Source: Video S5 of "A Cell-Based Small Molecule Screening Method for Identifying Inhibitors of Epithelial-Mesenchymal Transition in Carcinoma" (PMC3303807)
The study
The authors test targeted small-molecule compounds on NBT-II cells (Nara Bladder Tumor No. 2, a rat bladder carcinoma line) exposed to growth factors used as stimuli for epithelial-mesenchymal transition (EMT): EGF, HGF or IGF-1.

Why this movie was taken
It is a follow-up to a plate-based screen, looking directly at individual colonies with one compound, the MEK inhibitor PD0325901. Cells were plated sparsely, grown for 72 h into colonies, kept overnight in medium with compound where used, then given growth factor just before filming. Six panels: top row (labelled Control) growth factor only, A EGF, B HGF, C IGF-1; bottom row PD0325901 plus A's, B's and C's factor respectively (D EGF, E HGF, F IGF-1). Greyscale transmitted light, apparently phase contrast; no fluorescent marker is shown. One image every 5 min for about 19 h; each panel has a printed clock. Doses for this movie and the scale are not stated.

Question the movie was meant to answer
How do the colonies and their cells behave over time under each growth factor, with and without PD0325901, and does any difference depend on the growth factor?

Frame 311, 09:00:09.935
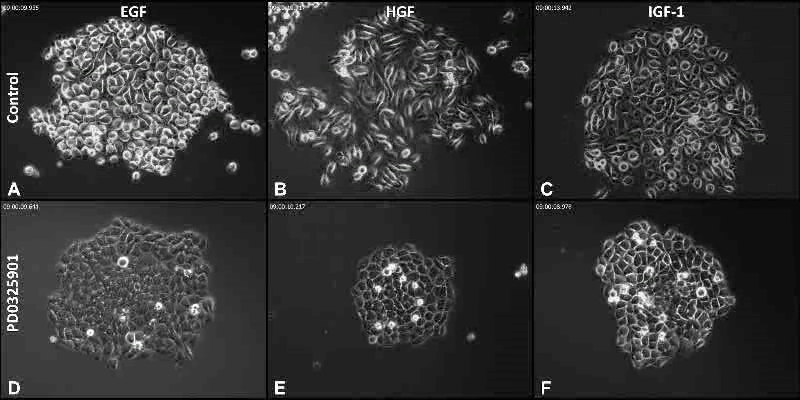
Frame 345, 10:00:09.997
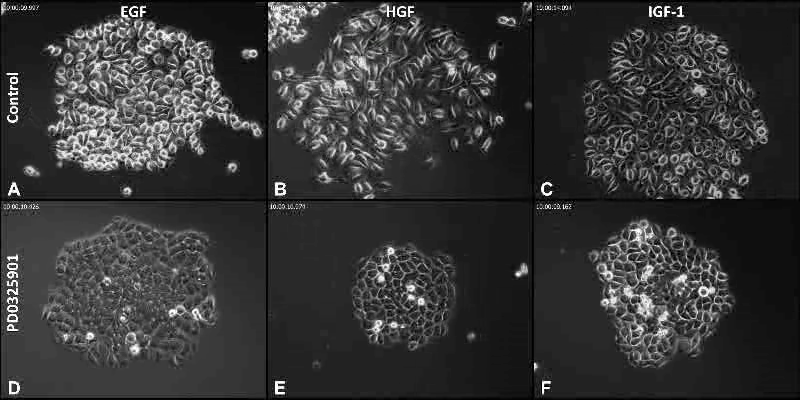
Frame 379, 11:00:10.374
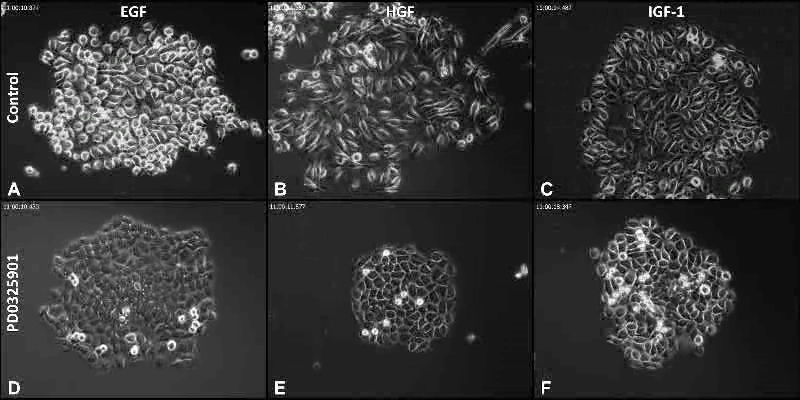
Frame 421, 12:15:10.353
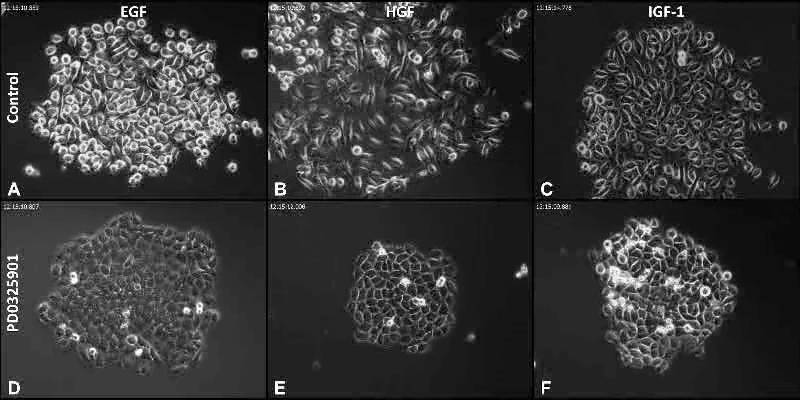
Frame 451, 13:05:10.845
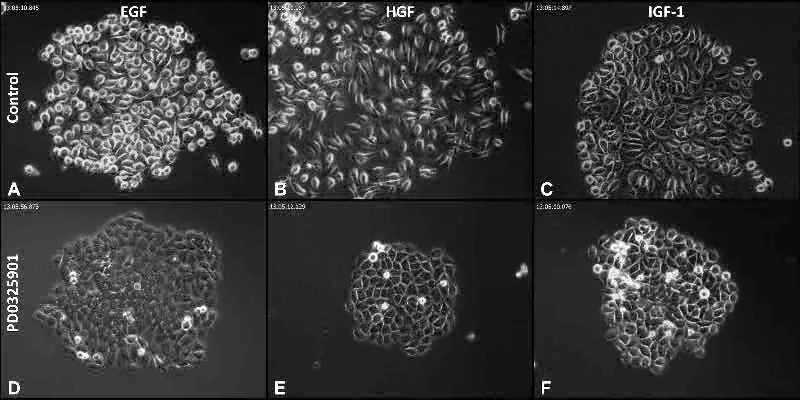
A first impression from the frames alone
Rounded cells build up and persist on a cohesive MEK-inhibited sheet. Seen: bright rounded bodies rise from about 5 at the start to about 30. They form a dense patch on one side around 12:15-14:50 and are more widely spread by 16:10. One interior cell stays round from about 08:40 to the end, far longer than the 15-25 min from rounding to splitting of dividing cells in this movie. The HGF plus inhibitor colony shows no comparable rise. Inference: rounding is uncoupled from re-spreading, through failed re-attachment after division, mitotic arrest, extrusion onto the sheet, or death. Similar accumulation in companion movies with other inhibitors argues against a purely MEK- or IGF-1-specific cause.

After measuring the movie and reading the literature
Round cells pile up on a drug-treated colony
In one colony of bladder cancer cells given a MEK inhibitor and IGF-1, bright rounded cells became about six times more numerous over 19 hours, but the same rise occurs with several other drugs and in some drug-free colonies, and its cause cannot be read from this film.

The cause is not established: the film has no death or nuclear marker, no z-stack and one colony per condition, and the one test of crowding I could run did not support it. What is established is the build-up.

In the colony given IGF-1 and the MEK inhibitor, bright rounded bodies rose from about 6 in the first sixth of the film to about 34 in the last, by two detectors, while colony area grew 1.36-fold and background stayed level. The dense patch on the left at 12-14.6 h and its later spread are visible. One cell rounds at about 8.2-8.8 h and stays a smooth ring for about 10 h without a visible split.

The HGF plus inhibitor colony has no such rise, as the first reader said. It does have equal persistence: 14 of 115 tracks last over 2 h there, 36 of 314 in the IGF-1 colony, and 64% of body-time is in tracks over one hour in both. Long-lived round cells are thus not special to the accumulating colony. Nor do most divisions fail: of 12 picked by eye in the HGF colony, 8 had daughters that faded within about an hour; 4 kept a bright body longer or merged with bright neighbours. The best-resolved group was followed round for about 70 min before bodies merged. I could not time reflattening in drug-free colonies, so whether the drug slows it is unknown.

The rise is not particular to this drug or factor. Across six movies it passes all three thresholds in 9 of 18 inhibitor panels and 3 of 10 drug-free panels; among the other IGF-1 plus inhibitor colonies, in 3 of 5. Scattered bright interphase cells inflate drug-free counts. Poor spreading does not predict it: 5 of 9 poorly spreading inhibitor panels rise against 4 of 9 spreading ones, and the correlation reaches p<0.05 at one threshold of three.

My best account, about 50%, is a mixed population of dividing, slow-to-flatten, extruded or dead cells retained on a cohesive colony that goes on growing; the screen gives about a doubling of cell number under this drug. Retained dead cells alone are the main rival. Mitotic arrest remains possible for the single 10-h ring.

The paper passages, figures and tables checked use the film for blocked migration only. Extrusion from crowded epithelia and mitotic escape with return are known, so at most this is a new setting for a known kind of event.

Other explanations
1. Drug-caused or spontaneous death with retained corpses as the main cause: about 25%. For: compact solid spots persist for hours in panel E. Against: the 10-h ring is smooth and unfragmented; the drug passed the paper's growth cut (ratio at least 1.8). Untested: no death marker.
2. Many short mitoses alone: about 5%. For: input of new tracks rises, and 8 of 12 divisions picked in panel E resolve within about 1 h. Against: 60-64% of body-time in F is in tracks over 1 h, though tracks in clumps may join different cells.
3. Mitotic arrest: possible for the single 10-h ring (about 35% for that cell; a detached or dead round cell is the alternative), under 10% for the population; splitting rings are seen in panel E and early in F.
4. MEK- or IGF-1-specific failure to re-spread: about 10%. Against: panel E has equal persistence without accumulation; other drugs and 3 of 10 drug-free panels rise.
5. Display or focus artefact: under 5% for the rise within F (stable background, discrete bodies). Contrast differs between panels, so absolute comparisons between panels are unsafe.

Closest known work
PMC12571905 (opened, passages) is nearest: crowded live MDCK cells are extruded apically and then die. Same: bright round cells associated with a crowded epithelial sheet. Differs: extrusion and its trigger are shown there; here neither extrusion nor crowding is shown.
PMC4696517 (opened, passages): confined mitotic MDCK cells escape upward, divide, and daughters return; those unable to escape more often die. Same: rounding for division in a confined layer. Differs: some daughters here stay round about an hour or more.
Search abstracts only: PMC12752489 (Ras-driven extrusion needs ERK phosphorylation, opposite in sense), PMC7063569 (Ras-MEK-ERK enhances mitotic rounding), PMC5303286 (PD0325901 reduces glioblastoma dispersal).
Left as new: only the description of build-up in NBT-II colonies under scatter inhibitors; the search for NBT-II gave no match, which is a limited search.

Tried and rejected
Median-relative detector at factor 3.2 crashed because one panel gave no detections; replaced at 2.2 with detections overlaid for D, E, F. The overlay shows rim cells are also marked, especially in D, and scattered drug-free colonies give many interphase hits, so counts there overstate rounding. With this detector maximum track length in F was 19 h; the stricter linker gave 9.2 h, so track lengths depend on linking. Crowding as a general cause was tested and not supported: S3 D, S3 E, S4 D and S7 E spread x1.5 or more and still rise, S6 F spreads x1.32 and does not; S4 E falls from 30 to 13. Hand tracing in the F patch was unreliable. A general failure of daughters to reflatten is rejected (8 of 12 resolve). No comparable round-to-flat timing was obtained for drug-free colonies: frames were viewed but density prevented tracing, so a drug effect on this time is untested.

